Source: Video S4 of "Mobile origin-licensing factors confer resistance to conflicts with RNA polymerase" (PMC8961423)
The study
The authors rebuild the first steps of yeast DNA replication (origin licensing) from purified proteins on single DNA molecules, and use TIRF microscopy to watch encounters between these proteins and a transcribing RNA polymerase. No cells are filmed.

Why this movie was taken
It belongs to the experiments with ORC, the budding yeast origin recognition complex, without the other licensing proteins. T7 RNA polymerase (RNAP, amber) is first stalled near its promoter, upstream of the replication origin ARS1, on a flow-stretched 21 kb DNA tethered at one end to the glass; adding UTP lets it resume. ORC (green) carries a dye on its Orc1 subunit. The DNA itself is not shown; it presumably runs vertically. Three panels, left to right: RNAP, ORC, merge. Each spot is a labelled protein, and the large squares are camera pixels. The printed clock runs from 0.0 to 352.0 s. No scale bar.

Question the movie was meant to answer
What happens to RNAP and to ORC, in position and in presence on the DNA, when transcription resumes and the two may meet?

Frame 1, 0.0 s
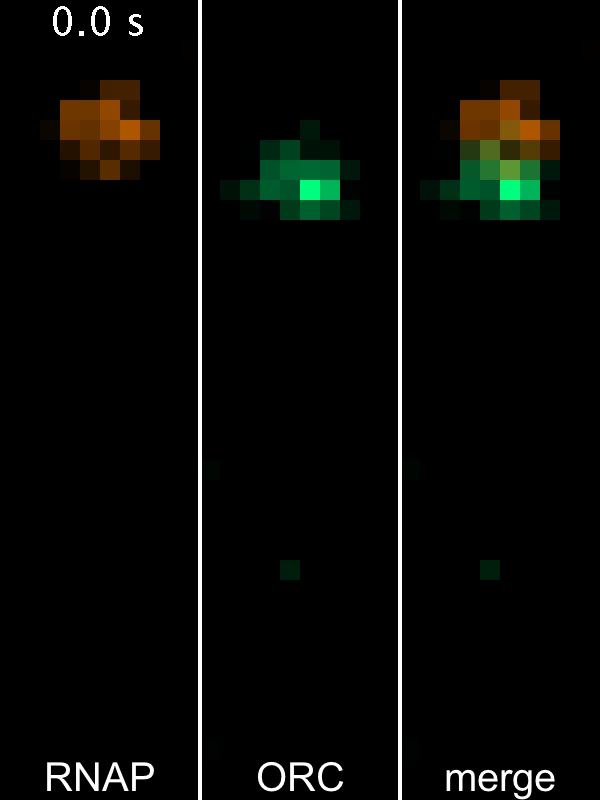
This is a rebuilt encounter between transcription and the first step of origin licensing on one DNA molecule. ORC is a six-subunit ATPase that binds and partly encircles DNA, preferring the consensus sequence in origins such as ARS1; with Cdc6 and Cdt1 it normally recruits the Mcm2-7 helicase. Here those partners are absent, so only ORC's own grip is tested. T7 RNAP is a single-subunit motor that threads along the template as it makes RNA, and its elongation complex holds firmly even when starved of a nucleotide. Once UTP returns, it should head toward the origin, where it could be blocked, pass ORC, evict it or push it along the duplex.

At the start both proteins are on the DNA, close but still resolved: the RNAP and ORC signals are centred about three camera pixels apart along the presumed DNA axis and overlap only at their edges. That fits RNAP stalled near its promoter and ORC just downstream, probably at ARS1, although the sequence is not visible and ORC also binds elsewhere. The overlap does not show contact, because each blurred spot is far larger than a protein. Beyond ORC the DNA carries no other clear bound protein. One frame cannot tell whether RNAP has resumed.

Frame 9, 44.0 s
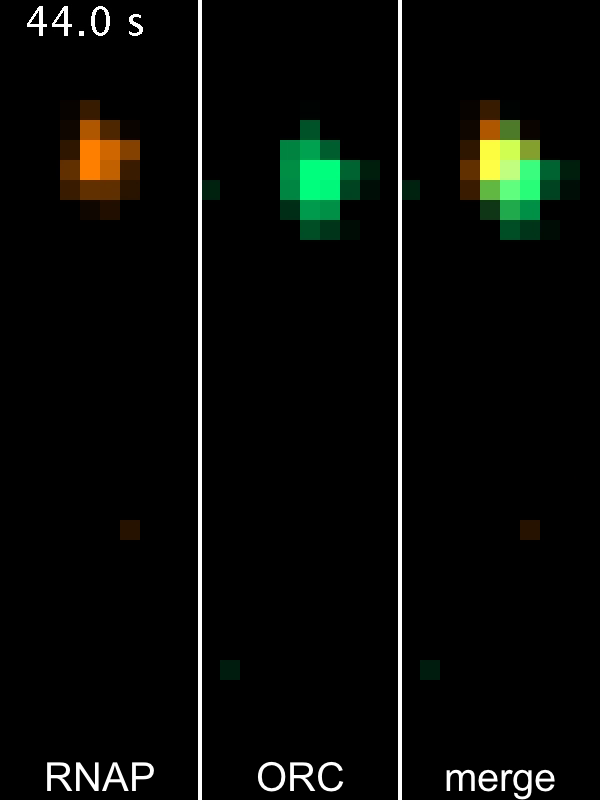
RNAP has probably resumed transcription and is closing on an ORC that holds its place. For about the first half minute RNAP only jitters around its starting site, so it was probably still stalled, waiting for UTP to arrive or slow to restart. It then shifts toward ORC between about 27 and 44 s, by roughly one and a half camera pixels in all. ORC's centre stays within about a pixel, so the gap shrinks because RNAP advances, not because ORC slides back, as expected if NTP-driven elongation moves the polymerase while ORC grips its site.

The signals now overlap strongly, their centres about one pixel apart along the DNA. That still spans many base pairs, so contact is possible but unproven. ORC shows no eviction or sustained displacement; its brightness flickers and recovers. The step is small, so continued downstream movement is needed to confirm elongation and to show whether RNAP stalls, passes or pushes ORC.

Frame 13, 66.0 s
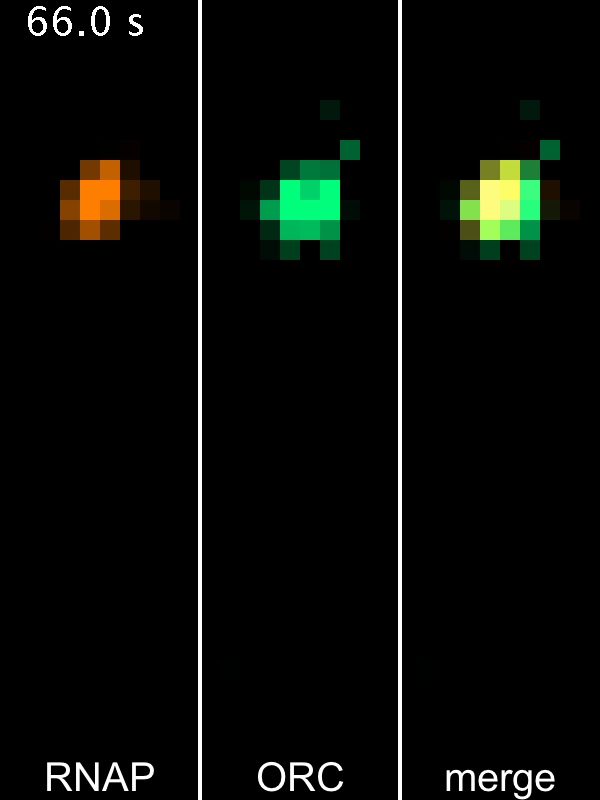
RNAP catches ORC early in this interval, ORC holds its place a little longer, and then both begin to move. RNAP's centre is already within about a third of a camera pixel of ORC's along the DNA by 49.5 s, close enough for a collision, although the optics cannot prove contact. Through 55 s RNAP gains almost nothing and ORC stays where it started. ORC's origin grip may therefore have resisted briefly before yielding, but two exposures are too few to call a pause.

Between 55 and 66 s RNAP advances a further one and a half pixels or so, and ORC shifts downstream by about the same amount. That is the pattern expected if RNAP's force has broken ORC's sequence-specific contacts while ORC still encircles the duplex. The shift is only slightly more than ORC's earlier wander, and motion of the tethered DNA could carry both proteins. ORC's signal varies mildly but is never lost, so there is no eviction, and RNAP has not emerged beyond ORC, so there is no sign of passing; sustained joint travel would support pushing over a stall.

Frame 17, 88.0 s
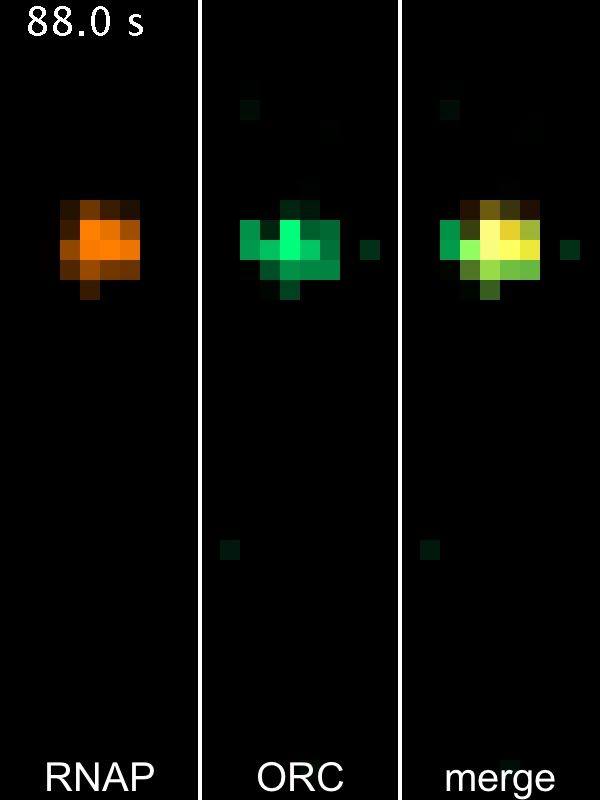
RNAP now appears to be pushing ORC along the DNA, with neither protein lost. Over these 22 s both move about two camera pixels further downstream, in small successive shifts, while their centres stay within about half a pixel along the DNA. ORC has now gone well beyond its earlier wander, so the tentative joint shift at 66 s looks like the start of real displacement. A firm roadblock would have stopped RNAP, and passing would have left ORC behind; neither is seen.

The drive is probably NTP-powered elongation. ORC's sequence-specific contacts would have to yield while its ring-like grip still encircles the duplex, letting it slide without dissociating. Drift or a change in DNA stretch remains possible, since no fixed mark on the DNA is visible.

Both signals dim together at 71.5 s and recover, which suggests a shared cause, such as the DNA moving briefly within the TIRF field, rather than unbinding.

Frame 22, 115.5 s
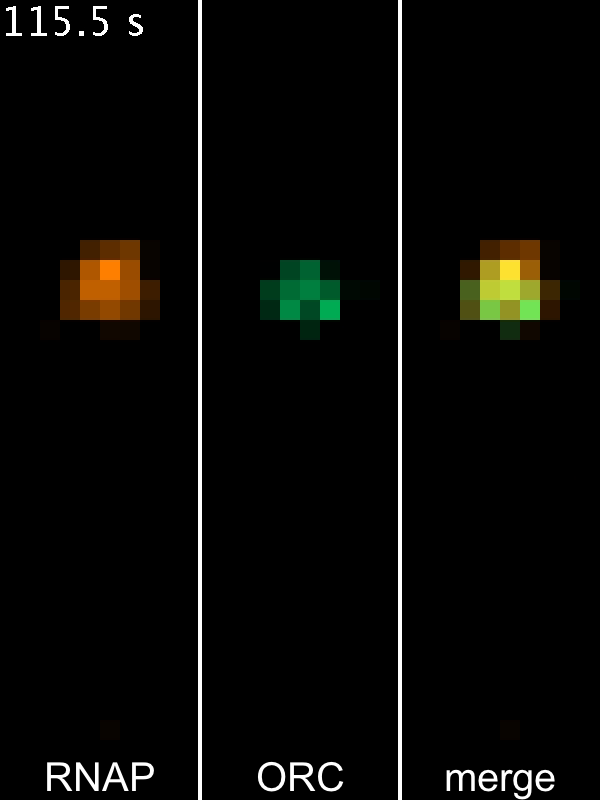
RNAP keeps pushing ORC along the DNA, which strengthens the reading that the origin-bound complex slides ahead of the polymerase instead of stopping it. After little movement until about 93.5 s, both advance in small steps, reaching roughly two camera pixels further downstream by 115.5 s, and their centres stay within about a pixel along the DNA. ORC now lies slightly ahead, the order expected if RNAP pushes from behind, but that offset is within the localisation scatter. RNAP still does not pass, and no second ORC signal remains behind.

ORC dims sharply at 93.5 s while RNAP stays bright, then recovers by 99 s beside RNAP; it is dim again at 115.5 s. Unlike the shared dip at 71.5 s, this probably reflects blinking of the Orc1 dye or noise. Loss and rapid replacement by another ORC is less likely, though not excluded. Sustained one-way travel makes random DNA motion a poor explanation, but slow drift remains possible.

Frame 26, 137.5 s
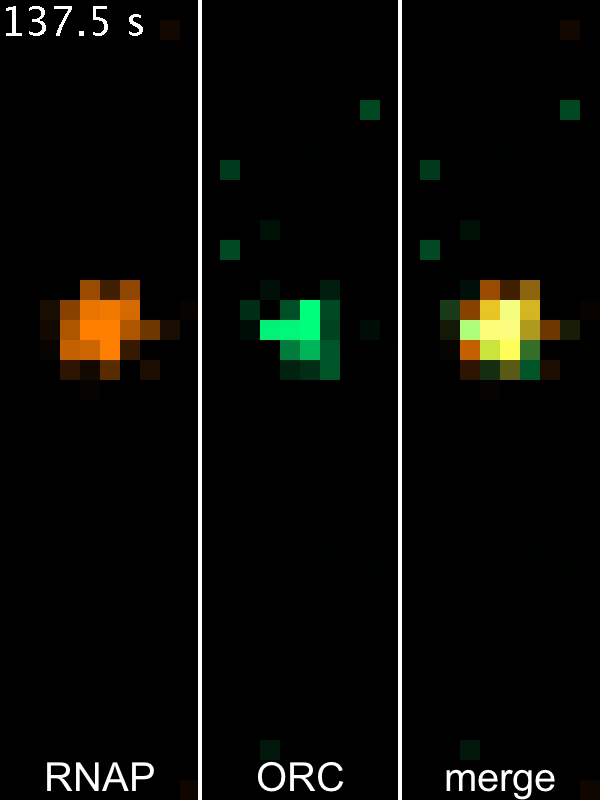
RNAP continues to drive ORC downstream, and the load does not visibly slow it. Both proteins advance about two more camera pixels along the DNA, in small steps through 132 s and then about a pixel by 137.5 s. That is close to RNAP's pace just before it met ORC, though the positions are too coarse to exclude modest slowing. ORC's hold on the duplex therefore probably offers little resistance once its sequence-specific contacts are broken, leaving a looser, encircling grip that slides.

Their centres stay within about half a pixel along the DNA, so ORC's slight lead at 115.5 s was not a stable, resolvable order. Their sideways offset at 126.5 and 132 s disappears by 137.5 s and is probably scatter, not separation.

ORC is bright again by 121 s at the same place beside RNAP, so the dimming at 115.5 s was not lasting loss and blinking remains likely. No clear ORC signal is left behind, so there is still no sign of bypass.

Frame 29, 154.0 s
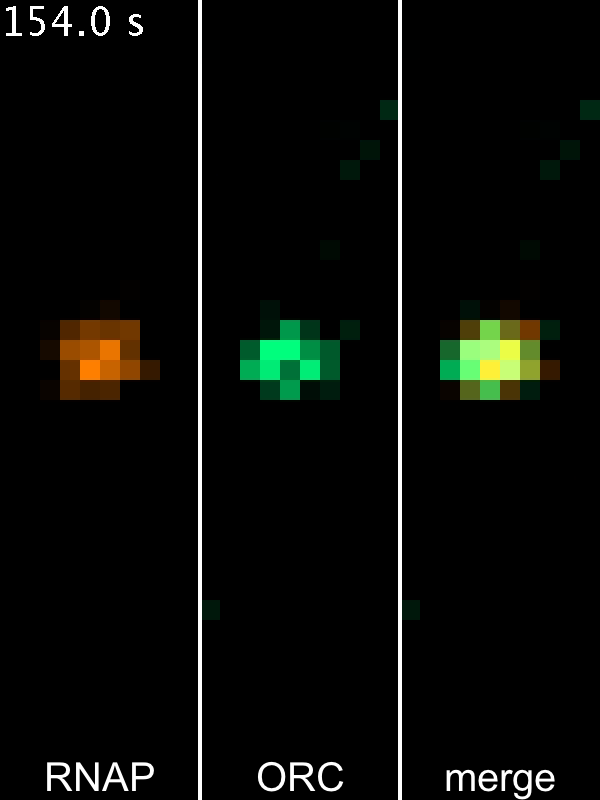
RNAP keeps carrying ORC downstream at about the same pace. Both proteins advance roughly one and a half camera pixels between 137.5 and 154 s, in sub-pixel shifts, with their centres within about half a pixel along the DNA. Since ORC began to move, shortly after 55 s, it has been carried about nine pixels. If the DNA itself has not drifted, ORC must by now be well outside its starting site, so whatever holds it no longer depends on that sequence. An encircling, sliding grip would explain this, although direct ORC–RNAP contact could also help keep ORC on board.

ORC's signal is weaker at 148.5 s and recovers by 154 s, so ORC is not lost. RNAP stays somewhat dimmer from 143 s onward while still moving, which probably reflects dye photophysics or noise rather than release. The faint ORC-channel signal upstream lies off the DNA axis, so it gives no evidence of bypass.

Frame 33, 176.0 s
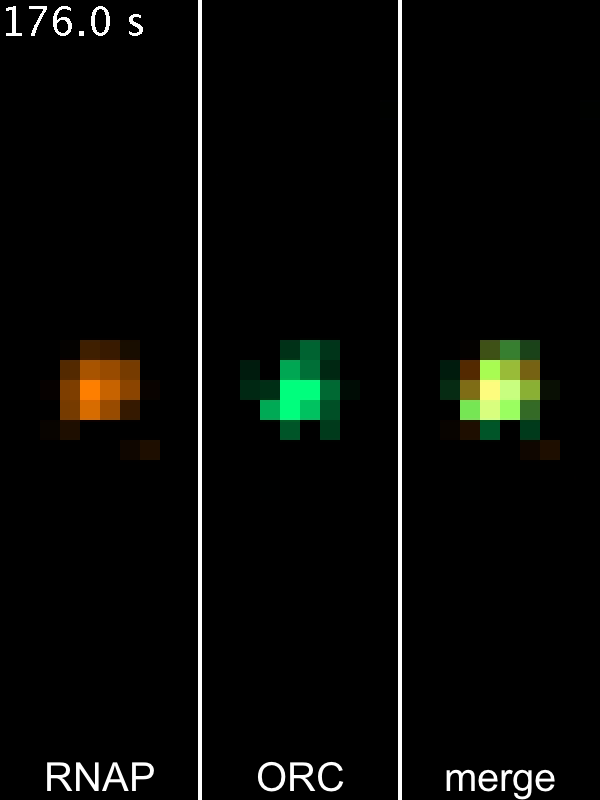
RNAP is still transcribing with ORC in front of it or alongside it, and ORC's hold on the duplex survives the continued displacement. Both proteins move about one and a half camera pixels further downstream between 154 and 176 s, in small shifts without a clear pause, and their centres stay within about half a pixel along the DNA. This is slightly less than over earlier intervals of this length, but the difference is within localisation scatter, so it does not establish that ORC's load is slowing the motor.

The pair has now stayed together for about 125 s. In optical-trap work, labelled yeast ORC on DNA typically lasted only some 5 to 20 s, though in different conditions (PMC7998030). Such persistence favours a mobile, probably encircling ORC over one that repeatedly falls off and is replaced, and RNAP may help to retain it. If ORC remains competent to recruit Mcm2-7, which is not tested here, such pushing could move the site of licensing away from the origin.

RNAP brightens again from 159.5 to 170.5 s before dimming at 176 s, so its earlier dimming was not lasting loss. No stable ORC signal appears behind it.

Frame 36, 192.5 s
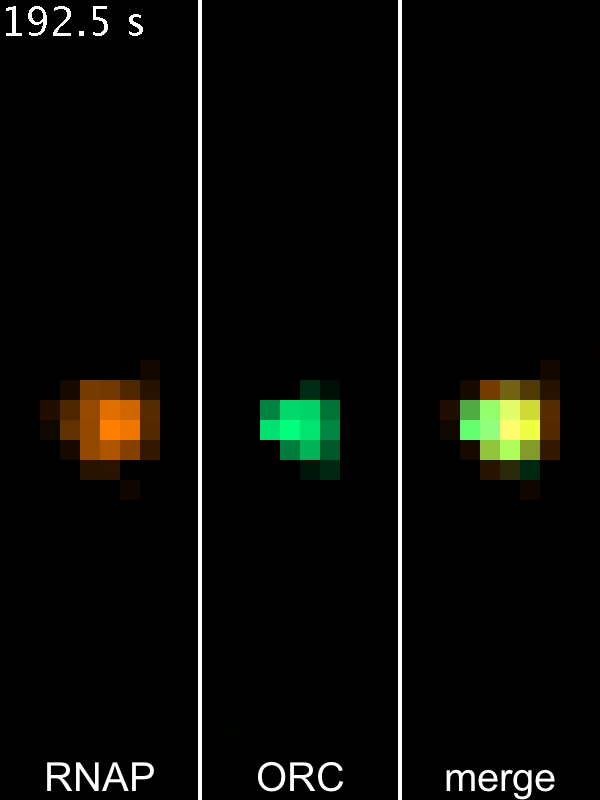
RNAP keeps elongating and ORC keeps moving with it, so the slightly smaller advance noted at 176 s was not the start of a stall. Both proteins travel nearly two camera pixels further downstream in 16.5 s, in small shifts, and their centres stay within about half a pixel along the DNA. The pace is at least as fast as in the previous interval, so any drag from ORC is probably still small compared with the force the motor can produce. The pair has now moved roughly twelve pixels since meeting, apparently without ORC regaining a fixed hold on any sequence it has crossed.

ORC dims at 187 s and recovers beside RNAP by 192.5 s, which again favours blinking or noise over loss. The two signals are offset sideways at 192.5 s, but earlier offsets of this kind disappeared, so this does not show separation. The brief ORC-channel signal far upstream at 181.5 s does not persist and gives no evidence that ORC was left behind.

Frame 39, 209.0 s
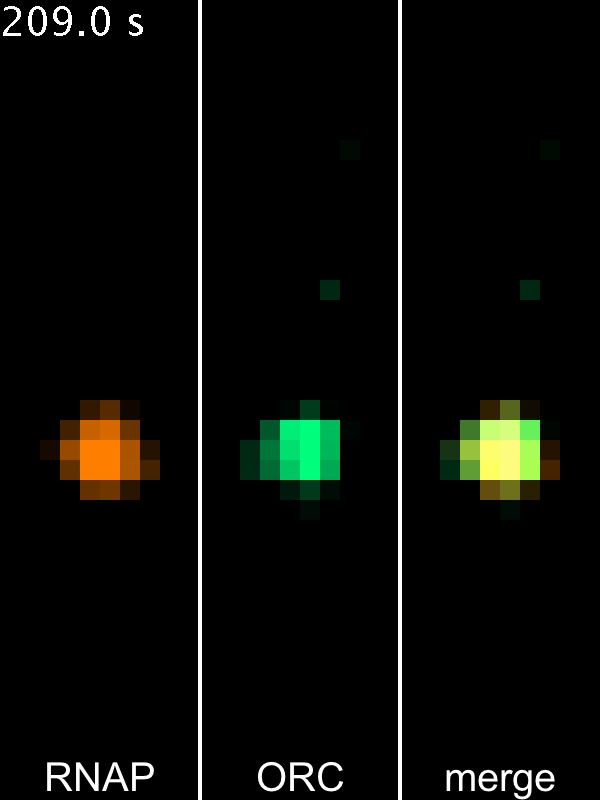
RNAP continues transcribing and ORC moves with it. Both advance a little over one camera pixel between 192.5 and 209 s, less than in the previous interval but within the spread seen so far, so there is no evidence of a stall. They have now stayed together for more than 140 s.

ORC's centre shifts downstream first and leads by about half a pixel at 198 and 203.5 s, before RNAP draws level by 209 s. That order would suit a loosely held ORC that can slip slightly ahead while RNAP blocks its return, but this offset is no larger than earlier scatter and cannot establish it.

Both signals are relatively dim at 198 s and brighter by 203.5 s, so neither protein has left. The sideways offset at 192.5 s has gone, confirming it was not separation. The faint ORC-channel specks upstream do not stay at one position, so they are more likely noise or passing molecules than ORC that RNAP has bypassed.

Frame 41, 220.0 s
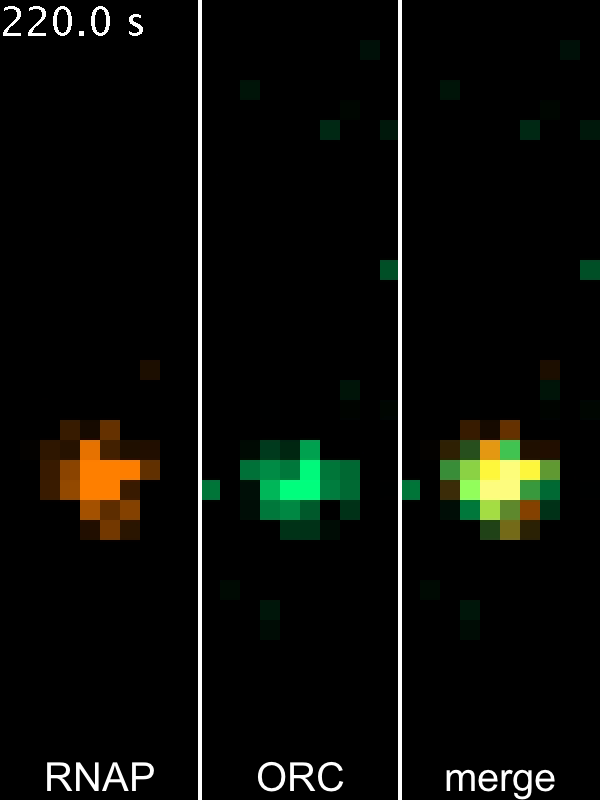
RNAP is still transcribing with ORC alongside it, so the smaller advance up to 209 s was not the beginning of a stall. Both proteins move about one and a half camera pixels downstream in 11 s. RNAP barely shifts by 214.5 s and makes most of its advance by 220 s, but this could be localisation scatter rather than a true pause and restart. ORC's centre is again ahead by about a third of a pixel, too little to establish the order on the DNA.

The pair has now travelled roughly fifteen pixels over more than 160 s, which continues to favour a mobile, probably encircling ORC that RNAP can push without ejecting it.

ORC is dimmer at 214.5 s and back to its former total by 220 s, so it is still bound. Both signals look more ragged at 220 s, and the faint ORC-channel specks appear at scattered positions, many off the DNA axis, so this is probably a noisier exposure, not ORC breaking away or being bypassed.

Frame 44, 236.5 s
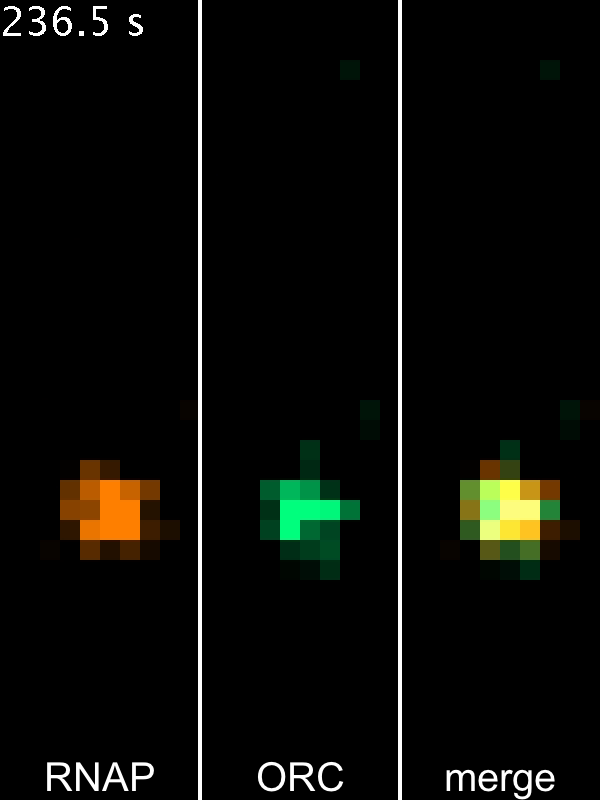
RNAP is still elongating and carrying ORC with it. Both proteins move roughly one and a half camera pixels downstream in 16.5 s, in sub-pixel shifts, with their centres within about half a pixel along the DNA. This pace is close to RNAP's when it was still closing on an ORC that stayed put. That match favours transcription as the drive for the joint travel, because drift of the whole DNA would have moved ORC then too, although drift that began later is not excluded. It also suggests that sliding ORC still costs the motor little.

ORC's signal is smaller and weaker at 225.5 s, then bright again beside RNAP by 231 s, so it is still bound. The scattered ORC-channel specks at 220 s have mostly gone, which fits a noisy exposure rather than ORC left behind. ORC has now stayed with RNAP for more than 180 s without visible bypass or ejection.

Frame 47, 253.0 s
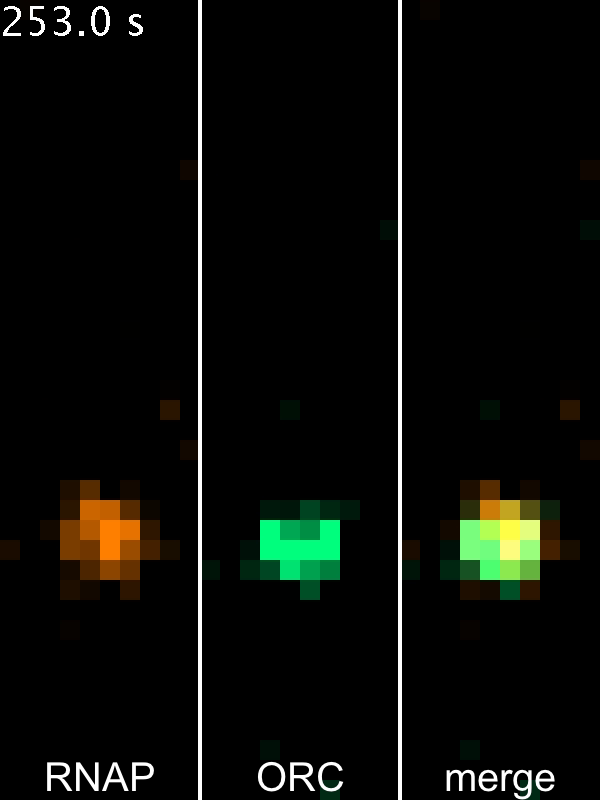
RNAP is still transcribing and ORC travels with it, with no sign of a stall, bypass or ejection. RNAP advances a little over one camera pixel downstream in 16.5 s and ORC somewhat more, in sub-pixel shifts, the largest by ORC at 253 s. ORC ends slightly ahead, by about half a pixel. Such leads have recurred in the same direction, as expected if ORC lies downstream and is pushed. But ORC's signal is also offset sideways by about a third of a pixel in these frames, where no order on the DNA would produce it, so a small mismatch between channels could cause the lead as well.

ORC has now been displaced for about 195 s without Cdc6. In structural work on ORC without Cdc6, the gap in its ring is occupied by part of Orc2, which Cdc6 displaces as it completes the ring (PMC8222357). If ORC stays on by encircling the duplex, this ring without Cdc6 is probably enough to retain it under load, perhaps helped by contact with RNAP.

ORC is weaker at 242 s but bright by 253 s, so it remains bound. RNAP is somewhat dimmer at 253 s, within its earlier flicker.

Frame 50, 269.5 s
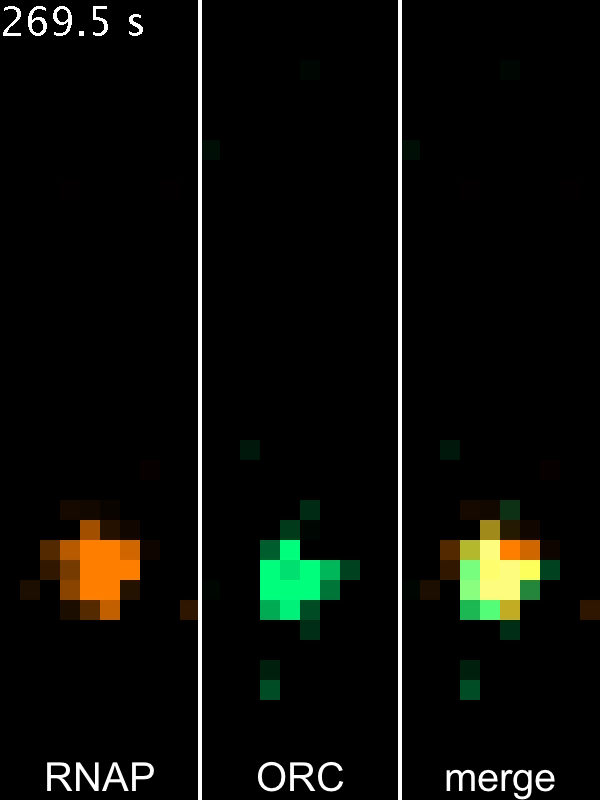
RNAP keeps elongating and ORC keeps sliding with it, now for about 220 s since they met, without visible stalling, bypass or ejection. Both advance about one and a half camera pixels downstream. RNAP shifts little between 258.5 and 264 s, but this is too brief and small to call a pause.

ORC's centre stays ahead by roughly a third to two-thirds of a pixel in all four frames. This persistence fits RNAP pushing from behind, but it cannot establish the order: each offset is within scatter, and a steady sideways offset of similar origin suggests that the two channels are slightly mismatched.

ORC dims at 264 s while RNAP stays bright, then recovers beside RNAP by 269.5 s. Replacement would require another labelled ORC to bind at that spot within seconds, so blinking or noise is likelier. The weak ORC-channel specks further downstream do not keep one position, giving no evidence of a second bound ORC in RNAP's path.

